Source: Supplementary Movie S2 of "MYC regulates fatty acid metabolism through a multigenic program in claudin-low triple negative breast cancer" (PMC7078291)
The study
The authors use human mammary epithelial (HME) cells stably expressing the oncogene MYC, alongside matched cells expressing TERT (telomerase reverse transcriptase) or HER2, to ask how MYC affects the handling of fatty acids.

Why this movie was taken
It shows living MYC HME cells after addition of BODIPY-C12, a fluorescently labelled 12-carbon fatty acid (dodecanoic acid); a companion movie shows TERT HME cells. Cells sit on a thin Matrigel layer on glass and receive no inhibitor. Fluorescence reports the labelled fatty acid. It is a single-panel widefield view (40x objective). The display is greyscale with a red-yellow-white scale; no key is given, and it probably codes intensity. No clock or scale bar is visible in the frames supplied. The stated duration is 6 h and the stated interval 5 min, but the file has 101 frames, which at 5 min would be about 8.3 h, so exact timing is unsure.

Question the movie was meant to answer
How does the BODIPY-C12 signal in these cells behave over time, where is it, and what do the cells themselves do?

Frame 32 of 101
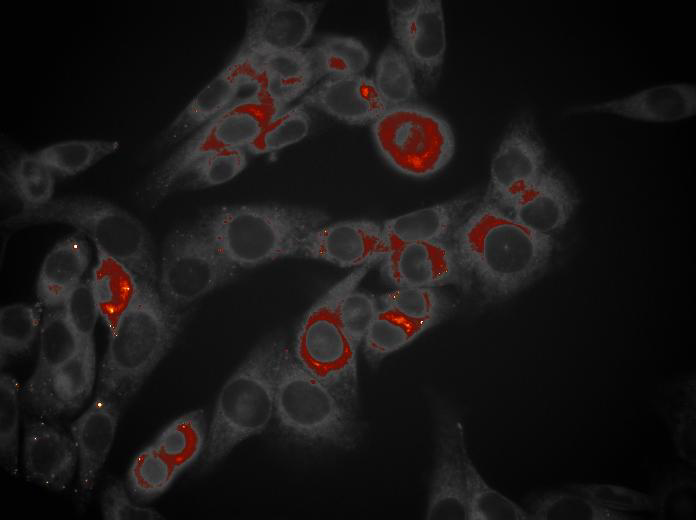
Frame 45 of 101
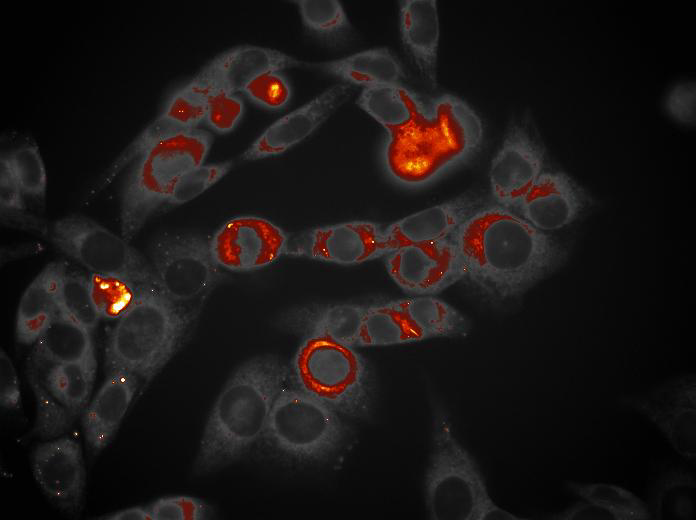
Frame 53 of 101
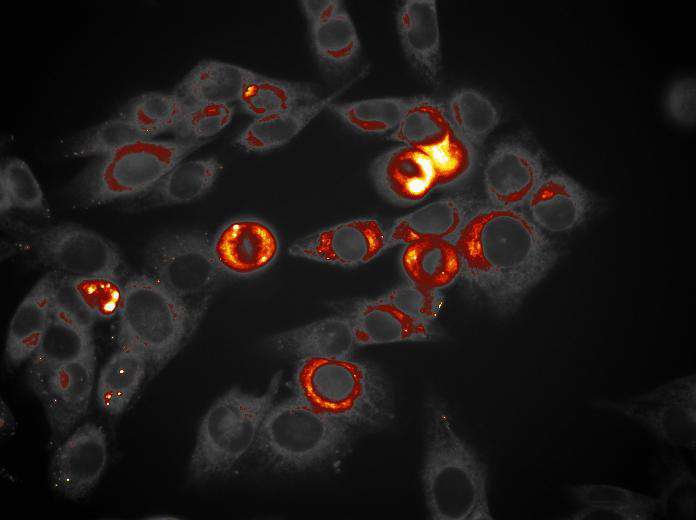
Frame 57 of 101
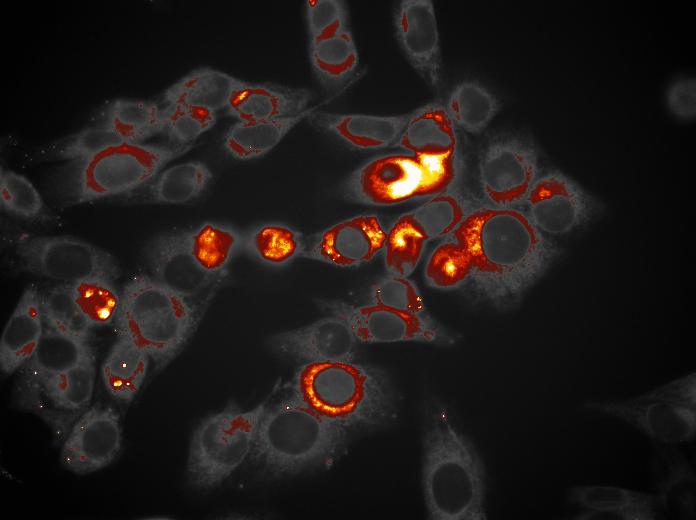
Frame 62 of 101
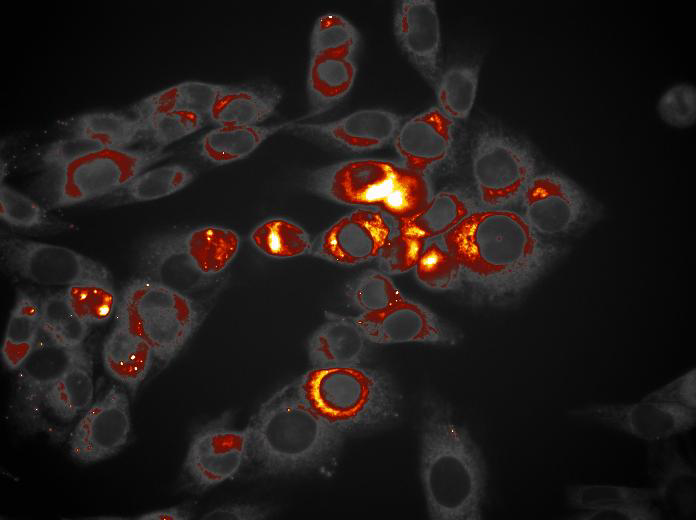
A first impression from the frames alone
Mitotic cells seem to gain BODIPY-C12 while already round, so rounding may not explain all the brightening. The large cell is compact by frame 36, and its diameter looks similar at frames 36, 39 and 42, yet its signal climbs steeply over those frames before division near 45-47. The angular cell is flat and dim until about frame 40. My earlier summary put its per-area gain at about 2.5-fold and its summed gain at about 1.6-fold by frame 53. Thickness explains higher signal per area, but in widefield it should largely conserve summed signal. Inference: MYC cells in mitosis may import or retain more fatty acid, or slow its loss. Alternatives are better light collection from a thicker cell near focus, spill from neighbours, a fluorophore that brightens in crowded membranes, or swelling of the cell.

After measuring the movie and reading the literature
Rounded dividing cells brighten, cause unresolved
One of five dividing MYC cells measured got brighter while its outline stayed nearly constant, but how much total fatty-acid signal it gained depends on an unexplained colour scale, and one non-dividing neighbour gained at least as much, so the movie does not show that division speeds fatty-acid uptake.

What could not be tested comes first. The file holds display colours, not raw counts, with no z-stack, no volume marker and no second dye. Total label per cell, its import and its loss are therefore not measurable here.

Cells round up to divide, and a thick round cell looks brighter in widefield. Is there more? In 1 of 5 dividing MYC cells (the large round cell) brightness rose while the outline stayed nearly constant: 3514 to 3606 px over frames 36-44, with the mean in a fixed disc up 46%. That part of the observation is seen.

The summed gain is not secure. Above a grey of about 72 the display switches to an unkeyed hot scale. Read linearly, all 5 mitoses gain. Edge continuity suggests the linear reading is too steep. At likelier slopes the round cell gains about 17-23% from frame 36, but only 8-14% from frame 34; with hot pixels clipped it gains 6% or falls 2%. The angular cell gains 15% at half slope, about 3% at k=0.3, and falls when clipped. Its rise also coincides with rounding, as in the remaining three. Fixed regions show larger rises (24-42% at k=0.3) but include neighbours.

One check supports conservation of the sum: a newly divided pair spread 1.5-fold in area with a level total. It is a single pair and does not test the bright colours. I put the claim that rounding leaves something unexplained at 55%.

Mitosis-specific uptake is weaker still, about 12%. Of 5 interphase cells, 2 stayed about level, 2 gained about 20%, and 1 with an intact nucleus gained 1.75- to 2.4-fold. The single TERT mitosis gained no faster than its neighbours, though during dye loading. Ongoing, uneven accumulation plus thickening is the simplest account.

The paper's movie legend already says fluorescence is higher 'particularly during cell division'. Fig. 2, the figure of that section, shows no BODIPY trace; other figures were not viewed. The nearest outside paper I opened, PMC9090323, reports dry-mass loss in early mitosis without a fatty-acid tracer. What is left is a caution: the brightening of dividing cells in this movie should not be read as faster uptake.

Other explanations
1. Ongoing accumulation that varies between cells, not tied to mitosis. For: M (1 of 5 interphase cells strongly, 2 of 5 by about 20%). Against: in B, C, D and F the rise coincides with rounding while 2 of 5 interphase cells stay level. About 45%.

2. Geometry plus display scale only. For: B's outline sum is about flat at k=0.3; A's gain depends on k and start frame; rises coincide with rounding in 4 of 5. Against: A at near-constant outline; one conserved spreading pair, which does not test the bright range. Cell height is unmeasured. About 40%.

3. Mitosis-specific import or retention. For: 5 of 5 MYC mitoses rise at k=1. Against: M; the TERT mitosis (1 of 1) no faster than neighbours. About 12%.

4. Fluorophore brighter in crowded membranes: untestable, no second dye.

5. Spill or contact from neighbours: contaminates fixed regions in B, C, D, F and A's full box; A's fixed disc is least affected.

6. Swelling: dilutes label rather than adding to the sum; cannot explain a summed gain.

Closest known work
PMC7078291 (source, read in passages): legend already notes higher fluorescence during division. Left over: a check against cell outline and interphase neighbours, which proves inconclusive.

PMC9090323 (opened, passages), nearest outside paper: mammalian cells lose dry mass in early mitosis, with lysosomal exocytosis, and it cites reports that endocytosis stops until anaphase. Differs: no fatty-acid tracer, suspended cells; direction if anything opposite.

PMC10173251 (opened, passages): label-free Raman imaging of mitotic SK-BR-3 cells; small rise in cytoplasmic CH2 lipid signal and polarised droplets. Differs: endogenous lipid, no uptake.

PMC4849650 (opened by keyword): BODIPY-C12 tracking in placenta; my mitosis keywords matched only references.

PMC10948896 (not opened; abstract): G1 lipid checkpoint.

My searches surfaced no paper following a fatty-acid tracer through single-cell mitosis; they cover titles and abstracts of open papers only.

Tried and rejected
Halo brightness as a scale-free total: depends on edge placement, inconclusive. Calibrating the hot scale from slowly brightening TERT pixels: they stayed at the same dark red for predicted values 50-105, which would suggest a wide first step, so it disagrees with the edge-continuity estimate. Lower-half box for cell A as clean evidence: dropped, the cell moved into it. TERT fall after division: not used, background rose (raw box 407k at f22, 434k at f40). Reversal after division in B: daughters stay compact, 205-257k at k=1, no clean reversal.

